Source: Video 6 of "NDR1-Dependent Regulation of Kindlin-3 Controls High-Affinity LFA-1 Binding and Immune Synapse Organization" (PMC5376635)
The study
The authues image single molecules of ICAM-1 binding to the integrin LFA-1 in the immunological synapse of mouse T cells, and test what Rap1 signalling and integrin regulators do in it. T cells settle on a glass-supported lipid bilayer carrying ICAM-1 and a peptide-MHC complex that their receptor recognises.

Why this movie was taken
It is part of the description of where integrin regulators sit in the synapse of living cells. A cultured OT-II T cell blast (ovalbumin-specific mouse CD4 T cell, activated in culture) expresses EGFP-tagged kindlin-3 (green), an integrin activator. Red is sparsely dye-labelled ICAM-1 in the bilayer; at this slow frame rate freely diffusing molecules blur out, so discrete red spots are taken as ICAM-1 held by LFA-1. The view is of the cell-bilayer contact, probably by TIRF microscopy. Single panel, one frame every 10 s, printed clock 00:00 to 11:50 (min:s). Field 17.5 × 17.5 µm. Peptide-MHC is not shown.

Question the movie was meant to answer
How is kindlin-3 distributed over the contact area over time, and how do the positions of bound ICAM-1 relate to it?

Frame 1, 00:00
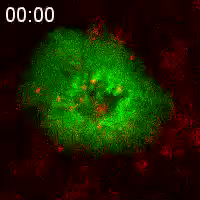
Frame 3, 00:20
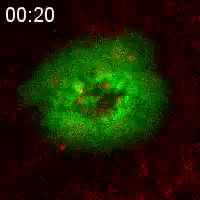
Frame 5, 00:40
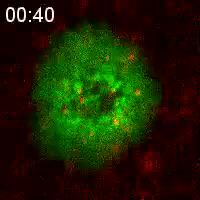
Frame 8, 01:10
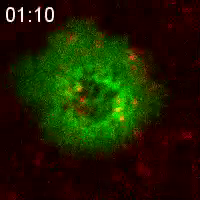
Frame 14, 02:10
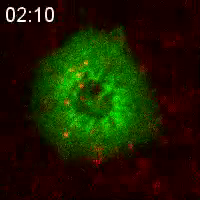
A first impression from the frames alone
One ICAM-1 site is occupied all movie and repeatedly swells into a patch. Seen: ICAM-1 signal marks the same place from 00:00 to 11:50, apart from slow drift, while kindlin-3 and the depleted centre rearrange around it. It also broadens at or beside this place (02:40, 04:40, 06:20, 09:50) and becomes compact again. Inference: a single stuck dye should not broaden, so more than one ICAM-1 probably visits a retained hotspot. Candidates are a stable LFA-1 cluster, a bilayer defect, or material the cell has deposited there that traps ICAM-1. Sharing the drift of the off-cell haze argues that the site is fixed to the bilayer rather than to the cortex.

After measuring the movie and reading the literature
One lasting ICAM-1 spot, probably a stuck probe
One red ICAM-1 spot under this single T cell stays lit for all 12 minutes at about the brightness of an ordinary spot, so it is more likely a probe stuck in place, with other molecules arresting beside it, than a hotspot refilled by many molecules.

What holds this spot in place is untested: the movie has no view before landing, after detachment or with LFA-1 blocked. All that follows concerns one site in one cell.

Most red ICAM-1 spots in this synapse come and go within a few frames. One, at the rim of the kindlin-3-poor centre, is present in 72 of 72 frames; parallel paths elsewhere are occupied in a median of 8% and at most 40%. The other 542 linked in-cell spots last seven frames or fewer. A fit that separates neighbours finds the site in every frame, while at control places the same fit reaches that strength in 4% of frames. Persistence is real.

Swelling is weaker. The site's spread is no greater than that of other spots and does not follow frame-wide blur. In two of the reader's four examples the second component lies well apart; in two, 02:40 and 09:50, it is unresolved. A constant dye added at nearby places broadens similarly, though the site ranks high (0.95), and its core brightens in broad frames. Some extra attraction of ICAM-1 is therefore possible.

Brightness argues against refilling. The site is as bright as a typical spot, shows no decay, and varies by 20%. Independent exchange without an empty frame would need about four or more molecules, varying by about 50% at four and 35% at eight. An ordinary bond, averaging 31 s, would not last 710 s (inference). A fixed single dye or small group is simplest, if exposure was brief enough; that setting was not found.

The first reader's drift argument does not hold up. The site moves like an off-cell patch in x but not in y, and like the kindlin texture in y but not in x. Attachment to bilayer rather than cell is not established. Stuck probes also seem rare: the supplement shows hardly any slow tracks without a cell. I put the stuck-probe reading at 0.7.

No other of the four movies opened has such an in-cell spot, but only Video 4 runs long enough to test it.

The source paper very probably includes the site: the thickest trajectory in Fig 3G lies on its path, among stable bindings. The text does not discuss it. It sits where kindlin-3 is about three-quarters of the ring level. At most this one track is questionable; others lie on the ring, and the paper's conclusion also rests on kindlin-3 knockdown. What is left as new is a caution about one track.

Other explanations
1) Retained LFA-1 cluster or trap exchanging several molecules: 0.1. For: halo rank 0.95, core brighter in broad frames. Against: no gap in 72 frames, CV 0.20, typical single-spot brightness, core-halo correlation 0.53 inside the constant-dye range 0.37-0.81. Exchange faster than one exposure, averaging out, is not excluded. 
2) Cell-deposited material holding a labelled ICAM-1 permanently: 0.1. For: lies at the depleted centre, y-drift like the kindlin texture. Against: full brightness from frame 1; ectosome paper found LFA-1 not enriched by immunofluorescence, but found some by mass spectrometry. Not separable from the best reading here. 
3) One unusually permanent LFA-1/ICAM-1 bond: 0.07. For: y-drift matches kindlin texture. Against: published maximum 175 s; x-drift differs from the texture. 
4) Bleed-through, focus or compression: 0.03. Against: green low at the site, width independent of other spots.

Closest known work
Nearest: PMC5376635 (source, opened): plots the site as a stable binding track. New here is only the reading that this one track lasts 72/72 frames and is probably not an ordinary bond. PMC3701909 (opened, passages): Atto647N pMHC under T cells, 1-10 s intervals, bleaching correction, lifetimes up to about 5 min; different ligand. PMC12993941 (opened, passages): engineered immobile ICAM1 engages LFA-1; here immobility would be accidental. PMC6748831 (opened, passages): ectosomes left on ICAM-1 bilayers; relevant to rival 2. PMC10776856 (opened, passages): LFA-1 nanoclusters; no 12-min site in the passages. PMC8896763 (opened, passages): bilayer review; nothing on stuck probes in the passages returned.

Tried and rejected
Unconstrained path optimiser jumped to a second site at (80,90), frames 1-14; replaced by a constrained path. Apparent gap at frames 47-49: the site remains beside a brighter spot. Focus or compression as cause of broadening: r 0.12. Poisson exchange: gap and variance test. Shared bilayer drift as proof of fixation: withdrawn after bootstrap, holds in x only. Centroid of the dark centre jumps by more than 10 px between blocks, too unstable to use. Single-Gaussian widths were inflated by neighbours.

